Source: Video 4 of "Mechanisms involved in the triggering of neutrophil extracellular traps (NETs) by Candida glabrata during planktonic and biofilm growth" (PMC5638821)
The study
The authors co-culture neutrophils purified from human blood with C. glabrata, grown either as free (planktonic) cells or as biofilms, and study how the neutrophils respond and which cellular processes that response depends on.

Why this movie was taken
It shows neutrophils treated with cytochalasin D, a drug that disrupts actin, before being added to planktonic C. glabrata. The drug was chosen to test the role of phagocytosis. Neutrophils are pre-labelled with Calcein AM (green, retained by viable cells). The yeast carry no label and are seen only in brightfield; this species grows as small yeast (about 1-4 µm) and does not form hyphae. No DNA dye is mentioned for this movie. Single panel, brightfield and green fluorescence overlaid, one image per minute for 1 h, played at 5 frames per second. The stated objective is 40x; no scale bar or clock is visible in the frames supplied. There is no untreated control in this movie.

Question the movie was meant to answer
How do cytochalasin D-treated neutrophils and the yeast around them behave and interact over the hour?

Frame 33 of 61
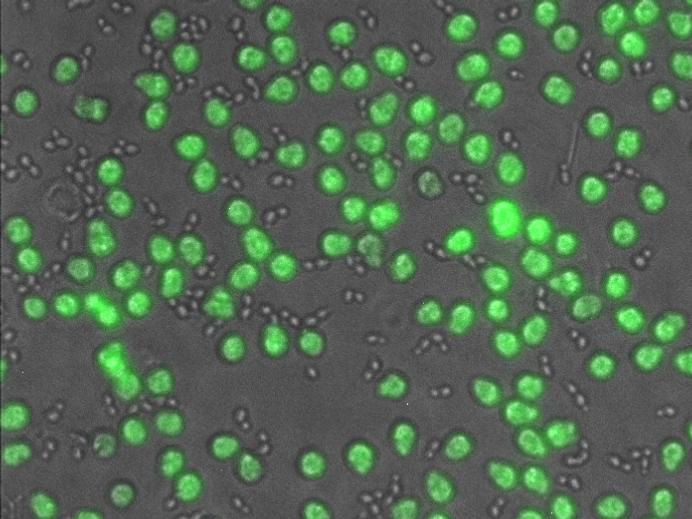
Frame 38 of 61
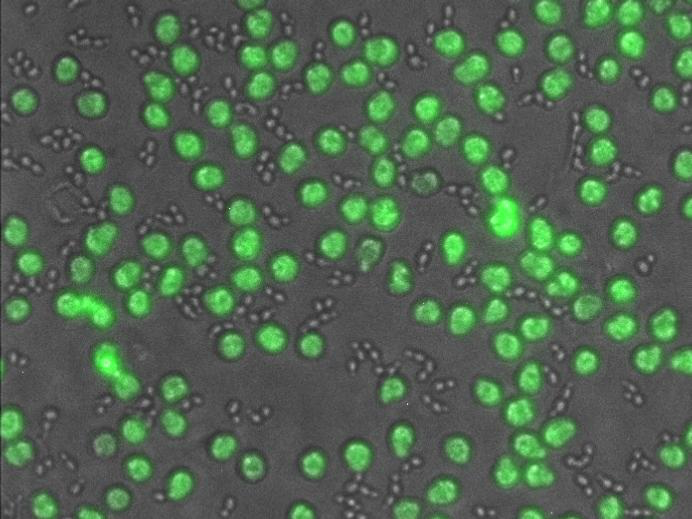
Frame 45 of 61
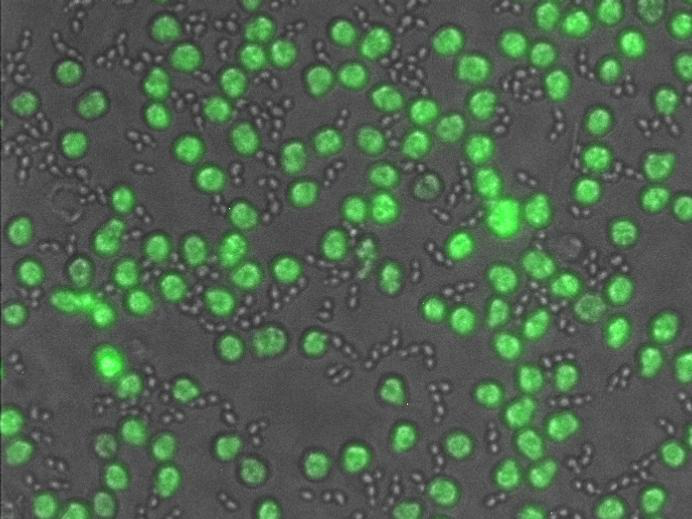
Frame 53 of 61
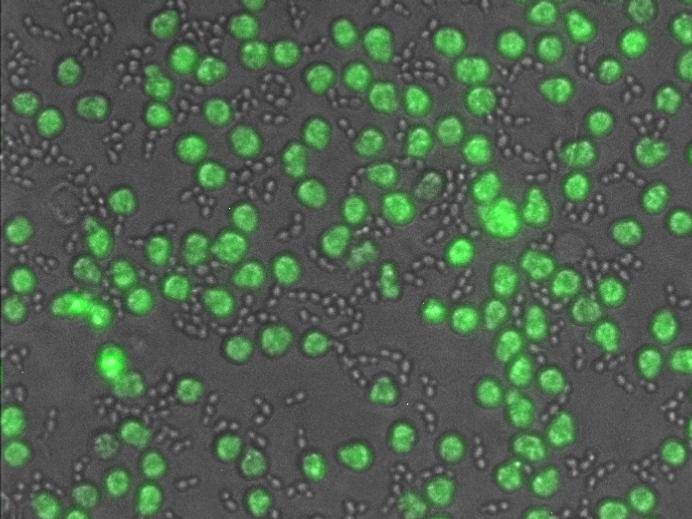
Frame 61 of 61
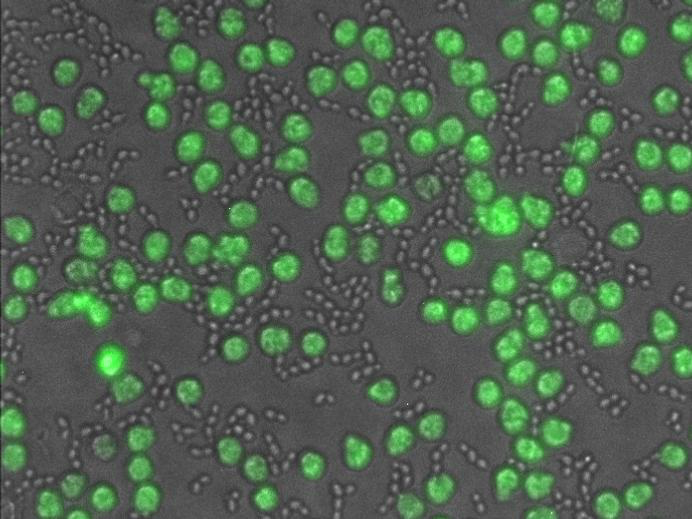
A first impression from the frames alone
One neutrophil lyses alone, and its pale remnant widens while yeast gather at its edge but not over it. Frames: the cell is well labelled in frame 38, dim in frame 40, and a crumpled unlabelled outline by frames 42-43. It then becomes a smooth, wider disc. Yeast crowd the adjoining gaps in frames 47-61, but few or none appear on the disc. Inference: rapid membrane permeabilisation, followed by spreading of the nucleus or cytoplasm into a soft body that keeps settling yeast off, or yeast that roll off it. Trap release is possible but cannot be seen without a DNA dye. The local, non-spreading death is unexplained.

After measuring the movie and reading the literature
One neutrophil bursts, leaving a widening pale disc
Among neutrophils treated with an actin-blocking drug, one cell of about 125 lost its live-cell dye within about five minutes and its remains spread into a pale disc with almost no yeast on it; whether the disc is chromatin, and whether it really keeps yeast away, was not tested.

What is untested comes first. This movie has no DNA dye and there is no drug-only or untreated control for the same hour. The nature of the disc, the cause of death and a NET response therefore cannot be decided.

What is seen is one event: 1 of about 125 neutrophils whose actin had been disrupted by cytochalasin D. A round, slightly small, bright cell loses calcein over frames 38-43 (123, 65, 42, 17, 7, 3, then 0), while the population mean barely falls. It stays in place and in focus. A crumpled body with a dense lump remains, then becomes smooth. Its inner radius grows from about 9.5 to 18 px over 17 min as it fades, though the final disc is only modestly wider than the intact cell. A tracking screen found no other persistent loss, but fragmented tracks could hide some.

The yeast pattern is weaker than the death. No yeast lies within 15 px of the centre in 14 of 15 frames (47-61), while the ring around it rises from 4 to 9. Beside unmatched empty patches this is ordinary (P = 0.26-0.48). Beside patches with an equally crowded ring it is low (P = 0.013-0.078), but those patches overlap and the matching was post hoc. An older ghost in the field also has few yeast at its centre. Occupancy of the floor and patchy settling are enough to explain it.

The other movies offer one partial parallel. In the untreated recording shown as Videos 2 and 3, 1 propidium-positive nucleus suddenly spreads, area 298 to 528 px with total red up about 10%, and its DNA cloud is almost blank in brightfield. That makes swollen chromatin possible here (0.5). The tempo differs, however, and yeast were not clearly excluded from that cloud (density ratio 0.25-1.08).

The paper reports calcein loss with PI halos in untreated cells, and says cytochalasin D eliminated NET formation, plotting about 96% inhibition. Its Fig. 5d contains the faint disc without comment. A single death in about 125 does not contradict the assay. Yeast contact is a poor trigger: 36 of 121 cells had yeast close by at frame 38 and one loss was found.

Chromatin swelling followed by rupture is described in PMC6138659, where early cytochalasin D reduces NETosis. What is new is only an unremarked single case.

Verdict: real lysis (0.93), spreading remnant seen, cause unknown, chromatin unproven, yeast exclusion suggestive. A DNA dye in drug-treated wells, with and without yeast, would settle it.

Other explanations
1. Cytoplasm or membrane ghost flattening, nucleus not dispersed: 0.4. For: no DNA dye, modest final width, a calcein-negative ghost already present at about (70,195). Against: that ghost has a bright thin rim and looks constant in size (by eye, not measured), while this disc has no bright rim and widens.
2. Yeast-triggered NETosis despite the drug: 0.08 (subset of the chromatin reading). For: yeast detections near the cell around frames 36-40. Against: 36 of 121 cells had a yeast within 22 px at frame 38 and 60 of 125 at frame 61, yet 1 loss was detected; about 96% NET inhibition in the paper; early cytochalasin D reduces NETosis elsewhere.
3. Background death from preparation, drug or imaging: about 0.65 as the cause of lysis. For: 1 of about 125, and a ghost and dim cells at the start. No control tests it.
4. Focus shift, drift or bleaching: under 0.03.
5. Clear disc is chance patchiness, plus the cell holding the spot until frame 44: 0.4. For: P = 0.26-0.48 against patches not matched for crowding. Against: P = 0.013-0.078 against ring-matched ones.

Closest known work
Nearest, opened: PMC6138659. Human neutrophils round up, chromatin swells, the membrane ruptures and chromatin spreads; cytochalasin D reduces NETosis when added up to 15 min after PMA. Same: rounding, rupture, spreading mass. Differs: PMA, DNA stain, drug after the stimulus, rupture at about 116 min, no yeast.
PMC5638821 (source, opened): lost calcein with PI halo in untreated cells with C. glabrata; not reported under cytochalasin D.
PMC7502743 (opened): actin disassembly precedes the other events of NETosis, including with C. albicans.
PMC6046457, PMC6834254 (opened by keyword): Candida NETs, no matching event in the passages shown.
PMC5670218, PMC10284916 (abstract openings only): particle-induced neutrophil necrosis with NET-like chromatin; NETs and necrosis look alike.
PMC7132277: not available.
LEFT AS NEW: only that 1 drug-treated cell in this movie did this, unremarked, with few yeast on its remnant. 6 searches found no report of yeast kept off such a disc.

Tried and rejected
Rejected: focus, drift, bleaching or departure; yeast contact as a sufficient trigger (36 of 121 cells near yeast at frame 38, one loss).
Discarded measurements: threshold-35 target area, merged with neighbours; low-threshold yeast detector, marked noise on the disc; ghost position in a check, corrected; yeast detections close to the target in a check, partly the cell's own texture.
AGAINST MY READING: yeast counts unremarkable beside unmatched patches, P = 0.26-0.48; Video 2 cloud yeast ratio up to 1.08; slow widening unlike the one-minute PI burst; final disc only modestly wider than the intact cell; an old ghost also has few yeast at its centre (0-3 counts) beside a crowded edge, so clearing is not specific; only 86 of 437 tracks last 40 frames or more, so other lyses could be missed.
NOT RUN: systematic search of Video 1; half-maximum sizes of the other PI-positive nuclei; a null using only spots vacated by cells.

